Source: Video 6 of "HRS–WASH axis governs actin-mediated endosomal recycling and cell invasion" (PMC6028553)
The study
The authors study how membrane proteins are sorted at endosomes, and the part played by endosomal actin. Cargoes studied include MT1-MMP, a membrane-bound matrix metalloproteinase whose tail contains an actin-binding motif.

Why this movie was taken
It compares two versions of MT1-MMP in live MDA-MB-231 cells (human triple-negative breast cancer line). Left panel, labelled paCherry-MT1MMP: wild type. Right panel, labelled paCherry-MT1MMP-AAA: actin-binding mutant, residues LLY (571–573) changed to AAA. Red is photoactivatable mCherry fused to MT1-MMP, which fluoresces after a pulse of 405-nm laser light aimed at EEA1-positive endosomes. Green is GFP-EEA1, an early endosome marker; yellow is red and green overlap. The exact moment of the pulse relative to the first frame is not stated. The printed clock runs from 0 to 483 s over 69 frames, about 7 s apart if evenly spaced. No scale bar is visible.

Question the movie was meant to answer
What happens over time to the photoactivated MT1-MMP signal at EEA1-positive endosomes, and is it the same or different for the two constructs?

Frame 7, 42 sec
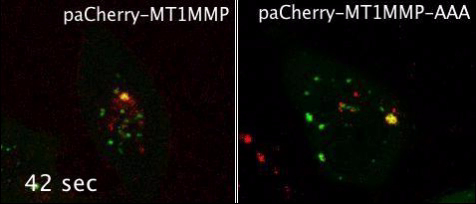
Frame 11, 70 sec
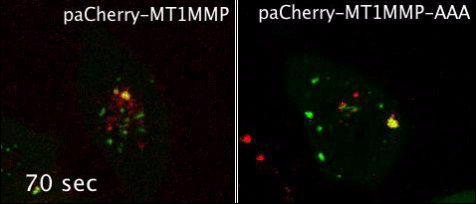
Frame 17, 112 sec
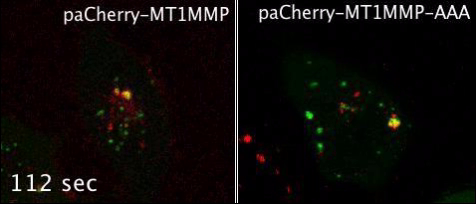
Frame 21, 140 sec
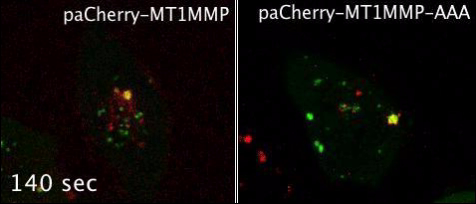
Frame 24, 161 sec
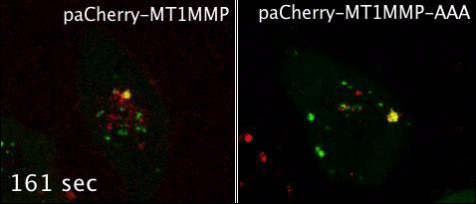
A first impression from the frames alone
AAA cargo repeatedly gathers in EEA1-poor caps and buds that seldom leave, then ends segregated from EEA1. Seen: small mCherry-rich, EEA1-poor bumps stand at the rim at 42, 63-77, 105-112, 133-140, 189, 203 and 231-252 s, mostly on the same general side in the first four minutes. At 483 s the body has an mCherry-rich side opposite an EEA1-rich lobe. Known: branched actin is thought to organise endosomal export domains. Inference: without LLY, cargo may still be sorted laterally but fail to be stabilised or released, which separates domain entry from scission or export. Recurrence on one side could mark a fixed exit site. Docked vesicles would look similar.

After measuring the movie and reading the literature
Mutant protease spot lingers beside one endosome
At the one mutant-cell endosome that could be followed, a small spot of actin-binding-mutant protease poor in the endosome marker sat on one side in 23 of 31 frames over about three and a half minutes and then was no longer seen there; whether it was a stalled bud or a neighbouring vesicle cannot be told from this movie.

What cannot be tested comes first. There is one mutant cell with one endosome, no membrane or actin marker, and the wild-type endosome sits in a red cloud, so its rim cannot be compared. None of the three other movies opened has this cargo with this marker. The mechanism is therefore untested.

Recycled proteins leave early endosomes through tubules and buds poor in EEA1. The source paper argues that MT1-MMP must bind actin to leave, and plots strong retention of the LLY/AAA mutant. The first reader saw this mutant gather in EEA1-poor caps and buds, seldom leave, then separate from EEA1.

One part holds. A red, EEA1-poor spot lies on the north to north-east side in 22 of 31 frames between 42 and 252 s. The count is 23 of 31 after correcting the red image for motion lag, and 23 of 31 after free alignment. It is 0 of 32 later by every method. Nothing is there before the pulse. Tracking suggests one or a few lingering objects, not a series of buds.

It is not a strict fixed site. Red also lies south and south-east just after the pulse, and on two sides in frames 17, 36 and 37.

The caps elsewhere are undecided. Red trails the endosome when it moves (vertical rho -0.70), yet correcting for this alone cuts patch frames only from 20 to 14 of 63. Free alignment cuts them to 7, but may erase true asymmetry. I withdraw the view that most are motion artefacts.

The end state is also undecided. At frame 69, motion lag removes almost nothing (14 to 13 pixels), and red is shifted west by 0.46 px in frames 44-68. That favours the first reader. But frame 69 is a single, last frame, and free alignment leaves no red-only pixels.

'Seldom leave' is not secure. The spot is lost at 259 s and a faint red dot is then seen further out; that it is the same object is inference. The spot could be a neighbour lit by the same pulse: there is a halo at 14-28 s and a gap at 77-84 s.

Sorting without separation when actin is blocked is already published (PMC3098849), and stalled buds are known after coronin loss. The paper reports retention but not this spot, and says mutant EGFR is mostly excluded from tubules. Left as new is one LLY-mutant spot at one endosome. A membrane marker, simultaneous two-colour capture and many cells would decide it.

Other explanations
Repeated entry into a cargo domain with failed release (first reader): about 20%. For: lateral bump in 23/31 frames, 14 non-NE patch frames survive lag correction, cargo largely retained. Against: no continuity or actin marker, red on several sides, a red dot moves outward after 259 s. 
Neighbouring vesicle: about 45% for the bump; for and against as above. 
Misregistration for everything: about 10%; rejected for the bump (22, 23 and 23 of 31), not for the caps. 
True segregation at the end: about 40%. For: frame 69 unexplained by motion (14->13 px), late westward red offset. Against: frame 69 is 1 frame, the last, after a fast shape change, and free registration leaves 0 px; a sub-pixel shift in compressed video is weak. 
Rotation or focus change: not excluded; green falls in frames 34-37. 
AAA-specific effect: untested, 1 AAA and 1 WT cell; WT rim not scorable.

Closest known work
Nearest, PMC3098849 (passages read): with latrunculin B, cargoes still sort within endosomes but do not separate, with few short tubules. Same split of sorting from separation; differs in drug versus cargo mutant, and cargo (EGF, transferrin). 
PMC9274145 (passages read): coronin loss spreads branched actin and stalls endosome buds before fission; differs in machinery versus cargo motif, Rab7 endosomes. 
PMC6599030 (passages read): MT1-MMP on WDFY2-positive endosomal tubules, WDFY2 in EEA1-negative subdomains; wild-type cargo. 
PMC3380866 (passages read): branched actin controls WASH domain size. Reviews PMC8265274 and PMC10049710, passages read. 
Left as new: only that LLY-mutant MT1-MMP was seen as an EEA1-poor lateral spot at one endosome; a domain-entry role is untested.

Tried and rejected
My earlier claim that most caps are motion offset: withdrawn, because lag-only correction leaves 14 of 20 patch frames. Misregistration as cause of the bump: rejected (22, 23, 23 of 31). Motion lag as cause of frame 69: not supported (14->13 px). Pre-existing red object: none in frames 1-2. One strictly fixed exit site: not supported, red on other rims in frames 3-5, 17, 36, 37. WT comparison: unusable; WT lag weak (x rho -0.31, p 0.011; y -0.10, p 0.42). Automatic tracking after frame 38 jumps to the west rim. First registration script failed and was rewritten; first crop of Video 3 missed the endosome.

